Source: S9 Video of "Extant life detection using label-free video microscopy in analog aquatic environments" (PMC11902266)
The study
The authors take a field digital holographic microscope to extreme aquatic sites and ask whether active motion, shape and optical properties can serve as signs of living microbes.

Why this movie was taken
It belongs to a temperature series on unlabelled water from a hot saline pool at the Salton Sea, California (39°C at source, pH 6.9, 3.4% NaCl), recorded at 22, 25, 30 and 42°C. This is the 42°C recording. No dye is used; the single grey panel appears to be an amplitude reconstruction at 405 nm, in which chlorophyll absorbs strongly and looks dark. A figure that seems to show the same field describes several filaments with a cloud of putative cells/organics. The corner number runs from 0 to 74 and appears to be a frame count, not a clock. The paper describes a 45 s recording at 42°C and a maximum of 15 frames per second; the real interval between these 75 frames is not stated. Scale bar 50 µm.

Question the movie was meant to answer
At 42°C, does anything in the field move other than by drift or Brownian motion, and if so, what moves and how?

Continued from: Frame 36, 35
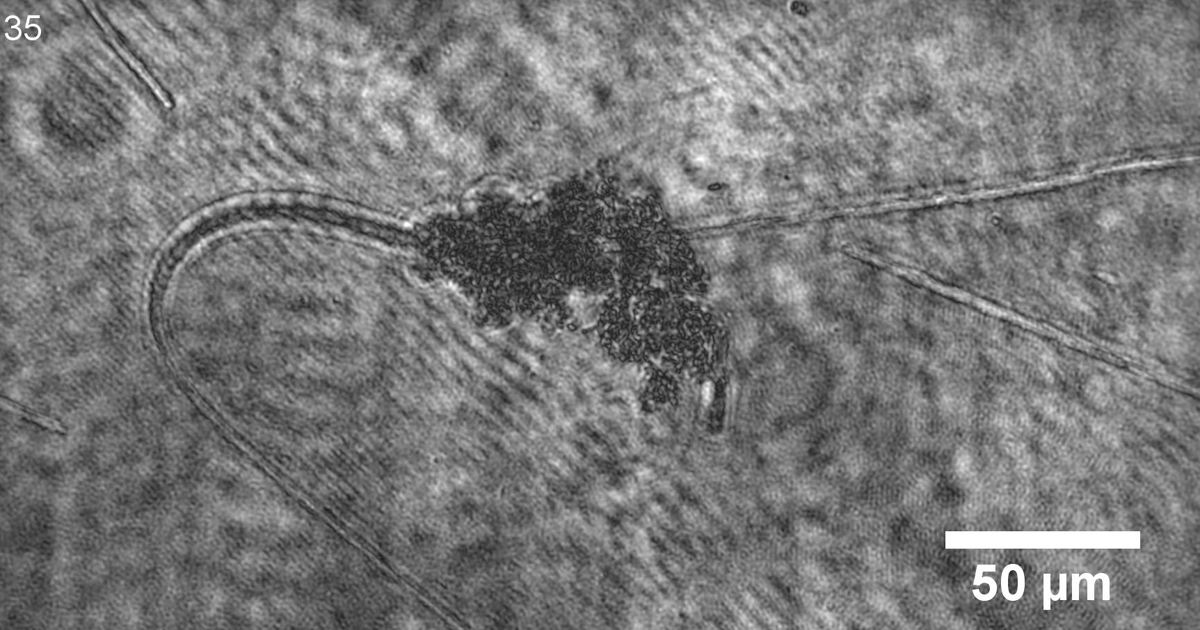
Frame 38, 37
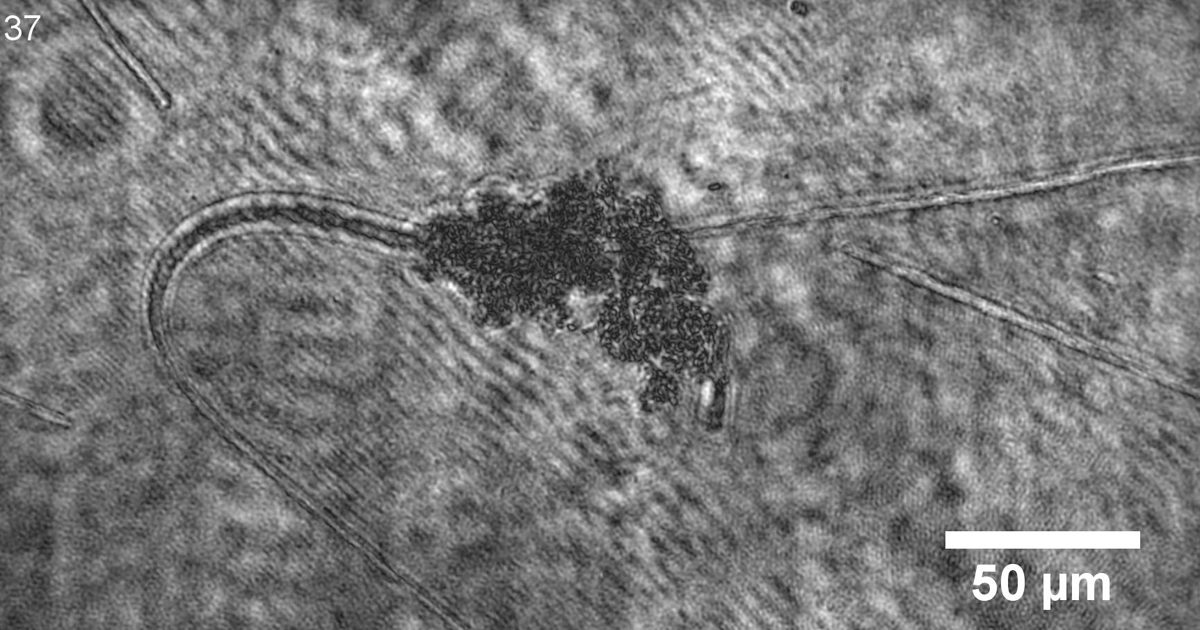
The filament outside the loop swings sideways again, and its lengthwise glide has nearly stopped. Its tip and its stretch at the field's edge shift together by about 2–3 µm toward the arch side in the first step, then settle back by up to 1 µm in the second, while the tip gains little length. The chain therefore moves almost as a stiff rod, probably pushed or pivoted by cells out of view. The small step back would suit uneven grip on a surface, but also a local eddy rocking a loose filament, so this stretch is weak evidence for self-propulsion.

The free filament beyond the hairpin ends its pause by withdrawing almost 1 µm along its axis. The far-side filament holds and the clump stays put.

The hairpin's arch settles back by about 0.5 µm while its outer bend holds, and oblique bands become clearer along the arch. Cells rotating or sliding slightly along the path would do this, as would a small focus change.

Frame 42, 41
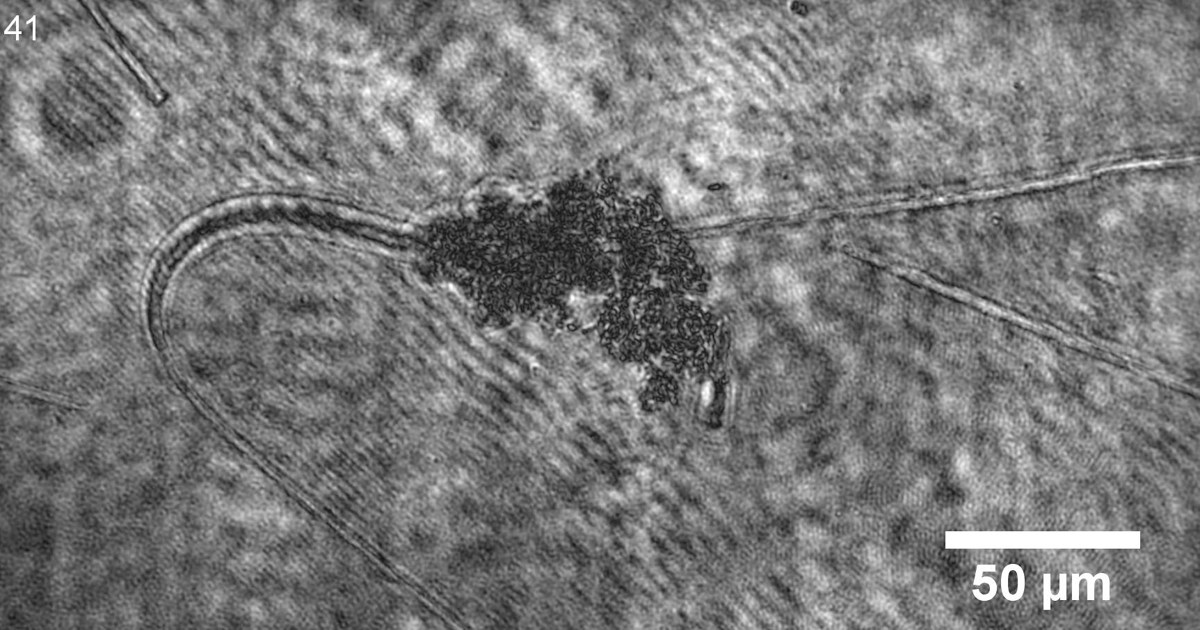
The filament outside the loop keeps swinging toward the arch and resumes some lengthwise advance. Its tip moves about 5 µm sideways and probably 2–3 µm toward the hairpin, in uneven steps. Its stretch at the field's edge shifts only about 2 µm net, jerking back once, so the filament turns as it moves, unlike the rod-like shift at clock 37. Cells beyond the field may be pushing it forward while it pivots, but a local eddy could still swing it. It also grows fainter and thinner, probably tilting or sinking out of focus, so its tip position is less certain.

The free filament beyond the hairpin backs away steadily by about 2 µm, against the creep of the loose specks, while the clump and far-side filament hold still. It is therefore travelling upstream, as a driven chain can and a drifting one cannot.

The hairpin's arch eases back by about 0.5 µm near the clump, and its bands slip slightly back toward it, so the earlier feeding has paused or partly reversed. Its dark core ends sharply where the thin limb begins; focus may sharpen that edge.

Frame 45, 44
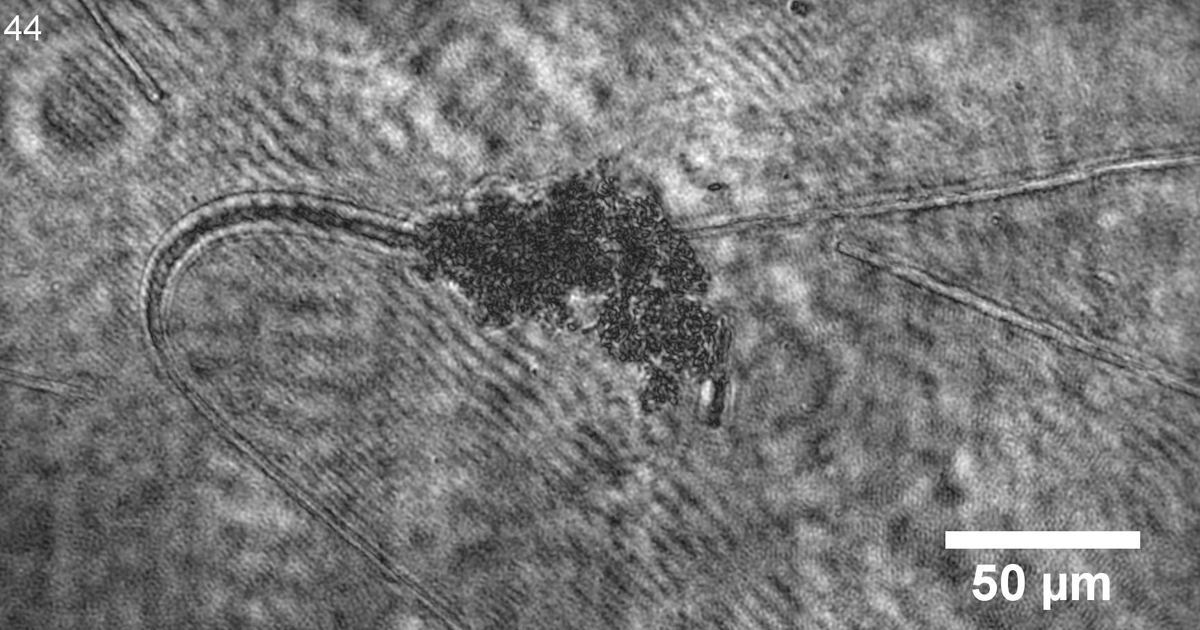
The far-side free filament starts moving again: after a long hold its tip advances about 1.5 µm toward the clump. The free filament beyond the hairpin continues its withdrawal, its end backing away by a little under 1 µm. These headings are similar, but both run against the slow creep of the loose specks, so the current cannot carry them. The clump holds still.

The filament outside the loop keeps swinging toward the arch by about 3 µm, its visible end and its stretch at the field's edge moving by similar amounts, and the end gains about 2 µm lengthwise. Cells out of view may be pushing or pivoting it, though a local eddy could rock a loose filament; its faint tip makes the advance uncertain.

The short filament at the clump's lower edge draws in further, by about 0.5 µm.

The hairpin's arch rises again by about 0.5 µm, regaining what it lost before clock 41. The blunt core end noted at clock 41 now tapers into the thin limb without moving forward, which suggests a focus or tilt change there.

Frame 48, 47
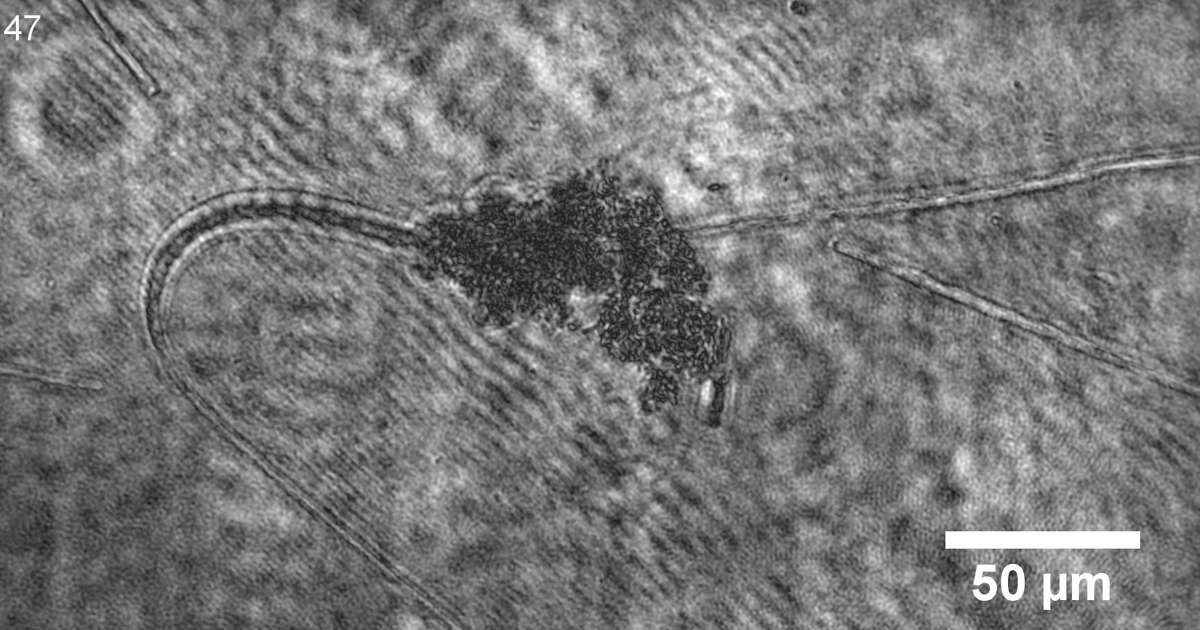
The free filament beyond the hairpin keeps withdrawing, by almost 2 µm over these frames, while the far-side filament creeps under 1 µm toward the clump. Their headings are similar but run against the drift of the loose specks, so the weak current does not explain them, and the clump stays put.

The filament outside the loop swings toward the arch, quickly at first and then more slowly. Its tip shifts about 2 µm sideways in the first step and roughly 1 µm more afterwards, with about 1 µm of advance toward the hairpin; its stretch at the field's edge moves 1–2 µm. A rounded end and two clear edges now replace the faint tip, so the end has probably risen into focus. This supports the tilting proposed at clock 41, but makes the small advance doubtful as gliding. The slowing fits cells out of view losing or renewing their grip, or a local eddy dying away.

The hairpin's arch rises by about 0.5 µm. Its core end looks blunt again and its bands become more regular, which suits slight sliding, rotation or refocusing.

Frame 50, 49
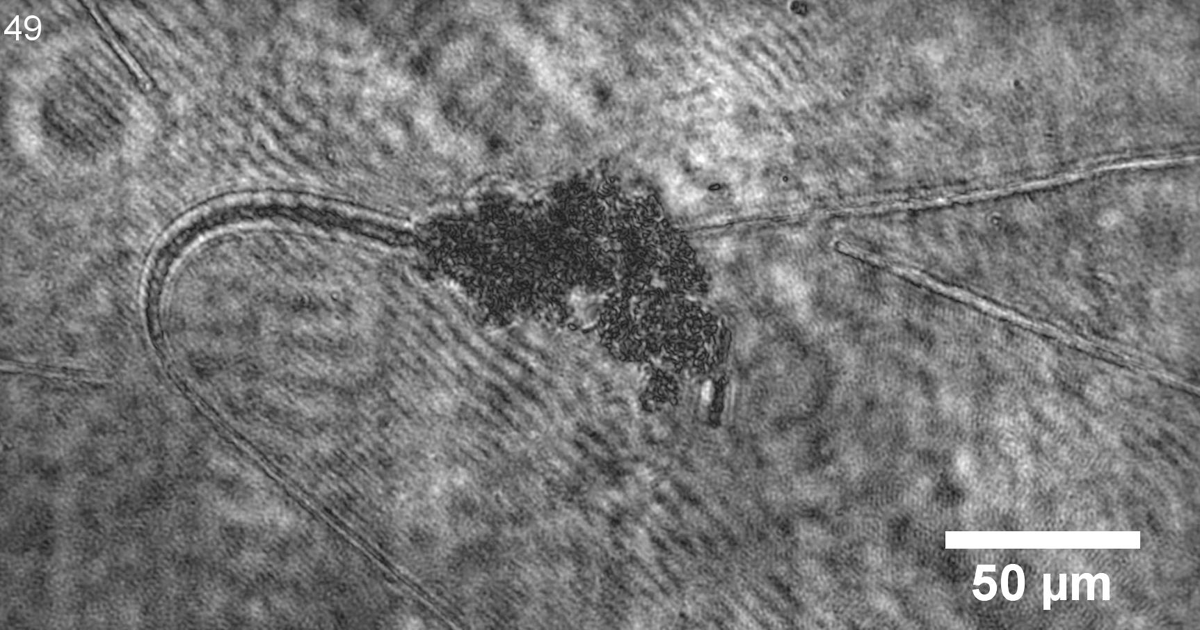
The free filament beyond the hairpin keeps gliding slowly backward: its end withdraws another 1–1.5 µm along its own axis, mostly in the last step. The far-side filament does not keep pace; its tip holds within about 0.5 µm and, if anything, backs off the other way. The shared heading at clock 47 therefore does not persist, which weakens a common current and favours a chain driving itself, though its motors remain unseen.

The filament outside the loop rocks rather than travels. Its stretch at the field's edge swings about 1.5 µm toward the arch, then settles most of the way back. Its line reaches about 2 µm nearer the hairpin, but the rounded end has blurred away, so tilting out of focus explains this as well as gliding does. Such rocking would suit a loosely gripped chain or a local eddy.

The hairpin holds its curve and its core end stays put, while its bands change again, so feeding remains paused and rotation unproven.

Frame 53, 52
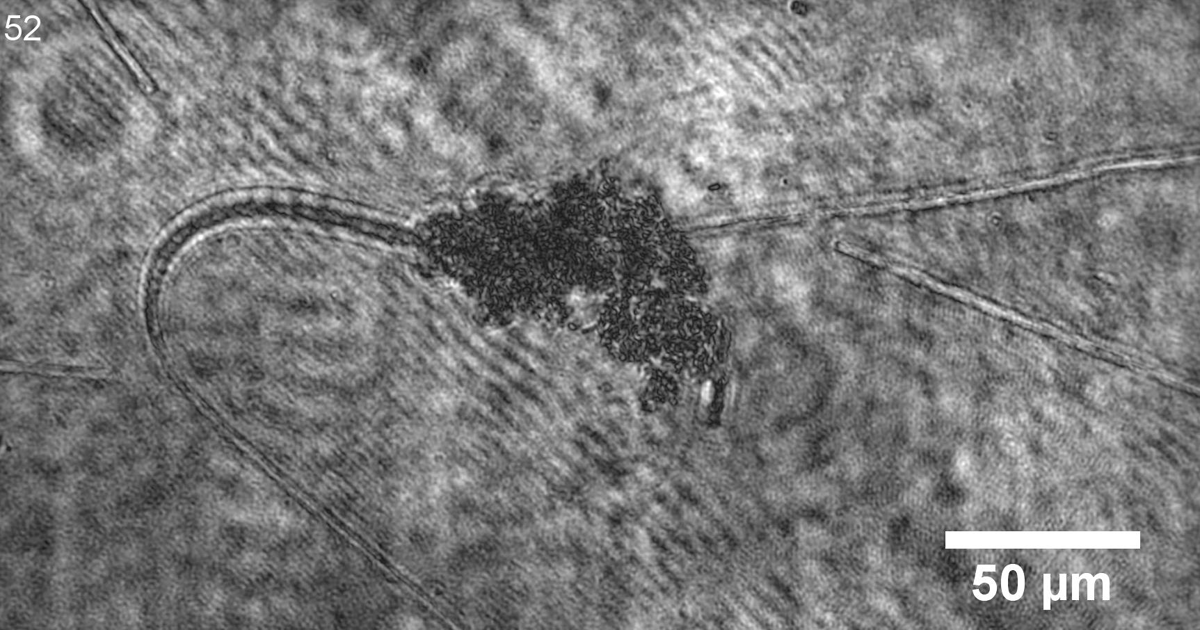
The hairpin filament flexes again: its arch rises by about 0.5 µm and its outer bend eases outward by about 0.2 µm, while the thin lower limb and the clump hold still. A little more length being pushed into the loop would do this; the dark core does not reach visibly farther around the bend. Clearer bands along the arch may reflect slight sliding, rotation or refocusing.

The free filament beyond the hairpin stops withdrawing and its end advances by a little under 1 µm. This could be another reversal, though one small shift is weak evidence. The far-side filament's tip holds.

The filament outside the loop glides forward more than it swings: its visible end gains about 1–2 µm toward the hairpin and shifts about 1 µm toward the arch, while its stretch at the field's edge hardly moves. The loose specks creep under 1 µm the same way, so the current may contribute, as may the tip changing focus, but a push from cells out of view is the simplest reading.

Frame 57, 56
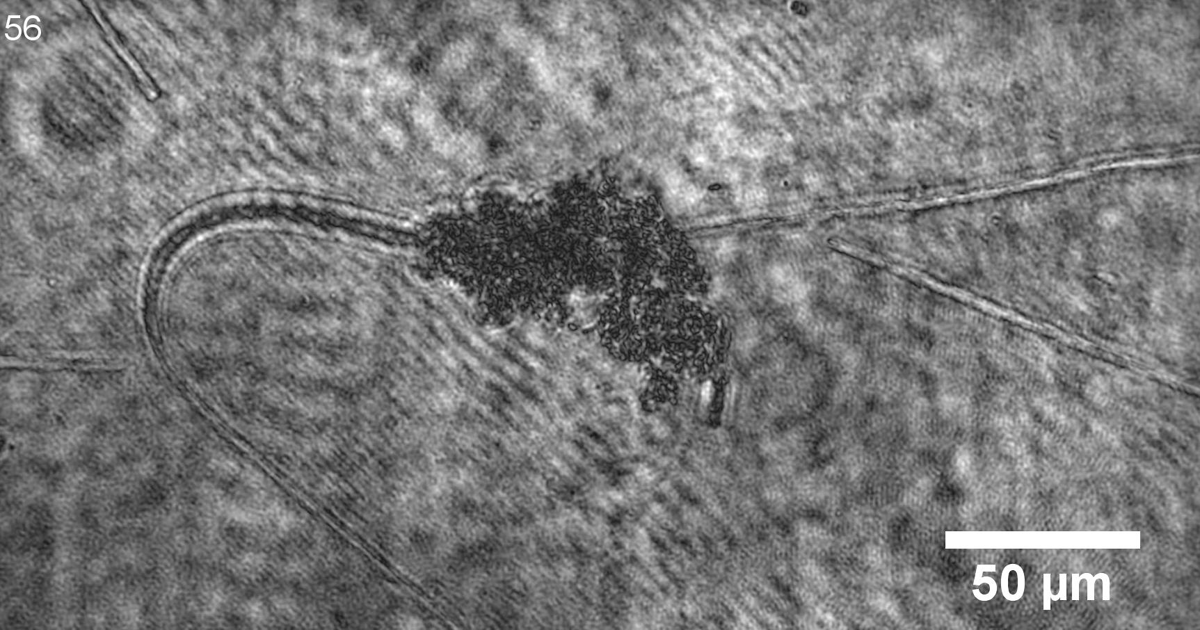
The free filaments on opposite sides of the clump now glide toward it from nearly opposite directions, among the clearest signs that each chain drives itself. The one beyond the hairpin advances about 1.5 µm in the first two steps, then holds, which supports the reversal suspected at clock 52. The far-side filament advances roughly 2 µm along its own axis, against the slow creep of the loose specks. No shared current would carry both inward past a clump that stays still, although the sharpening of the first tip and thinning of the second mean focus adds some uncertainty.

The filament outside the loop gains about 2.5 µm toward the hairpin, mostly early, and its line then steps about 1–2 µm toward the arch in the last frame. A renewed grip by cells out of view would suit this, as would an eddy plus refocusing. A small dark body also edges into view at the field's margin beside a stuck particle; what it is cannot be told.

The hairpin's arch settles back by about 0.5 µm, so the rise at clock 52 was probably rocking rather than lasting feeding.

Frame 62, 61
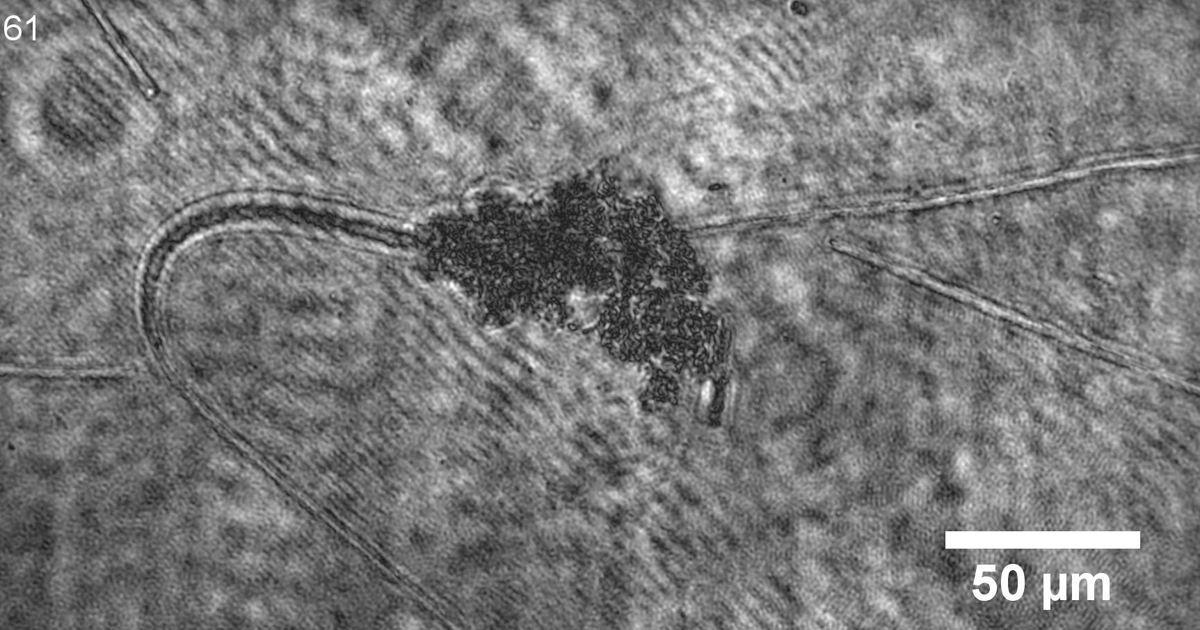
The filament outside the loop changes direction: after its long sweep toward the arch, it swings back by roughly 2 µm, mostly early, and then its visible end reaches about 3 µm farther toward the hairpin's outer bend. The two now nearly meet in this view, but depth is unresolved, so touching is unproven. Cells beyond the field may be alternately pivoting and pushing the chain. An eddy could rock it back, and the faint tip coming into focus could add apparent length.

The free filament beyond the hairpin resumes withdrawing, its end backing away from the clump by about 1 µm in small steps. That would be another reversal after its advance at clock 56, although the tip also brightens with focus. The far-side filament holds its tip, so the paired inward gliding has ended and the clump again shows no field-wide drift.

The hairpin keeps its curve to within about 1 µm. Its mottled core becomes more continuous along the arch, consistent with rotation or refocusing, with no sign of renewed feeding.

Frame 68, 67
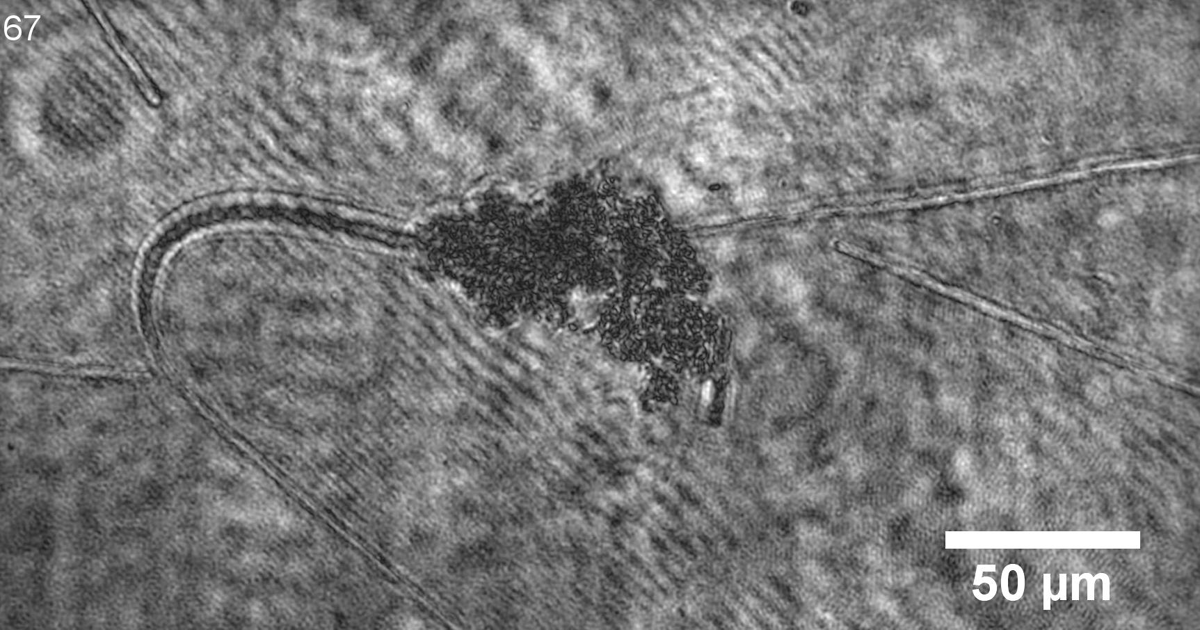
The free filament beyond the hairpin reverses once more: its end advances about 2.5 µm toward the clump, mostly along its axis, in small steps, more than undoing the withdrawal noted at clock 61. The far-side filament meanwhile backs away by about 1–1.5 µm. Their headings are similar and now match the slow creep of the loose specks, which covers a little over 1 µm, so the weak current could account for the far-side shift and part of the other. It cannot explain the reversal itself, because the specks have kept the same direction throughout, nor the hairpin's outer bend, which bows roughly 1 µm the opposite way. Separately driven chains still explain this better, although their motors remain unseen.

The filament outside the loop tilts: its visible end shifts slightly away from the arch while its stretch at the field's edge moves slightly toward it. The end also reaches about 3–4 µm farther and now meets the hairpin's limb in projection. The limb is not pushed inward there, so contact remains unproven; refocusing may lengthen the tip.

The hairpin's bulge continues the slow bowing of the bend and has quickened, which suggests renewed feeding.

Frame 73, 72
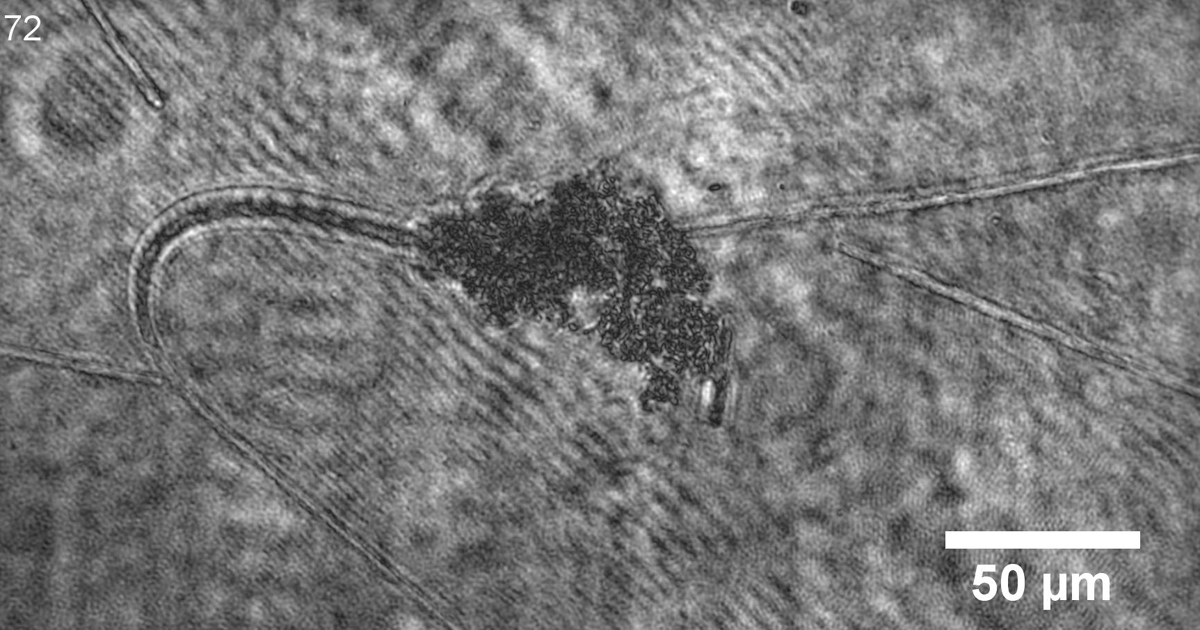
The filament outside the loop pivots and pushes forward together. Its stretch at the field's edge swings 3–4 µm toward the arch, mainly in one early step, while its tip shifts about 1.5 µm the opposite way and advances 1.5–2 µm, in smaller continuing steps, across the hairpin's thin limb in projection. Opposite swings about a point between them suit a chain pivoting on a grip while cells out of view push. A local eddy could turn it, and the sharper tip may partly reflect focus. The limb shows no clear dent, so contact stays unproven.

The hairpin's bend bows out by roughly another 1 µm and its arch rises almost as much, so the bulge noted at clock 67 has persisted, which makes renewed feeding more plausible. It moves against the creep of the loose specks. Its core ends bluntly again without clearly advancing, and its more regular bands suit sliding, rotation or refocusing.

The free filament beyond the hairpin advances about 1 µm more, and the far-side filament withdraws by a similar amount, though its tip is fading. The current runs the same way and could carry much of these two small shifts; the clump stays still.

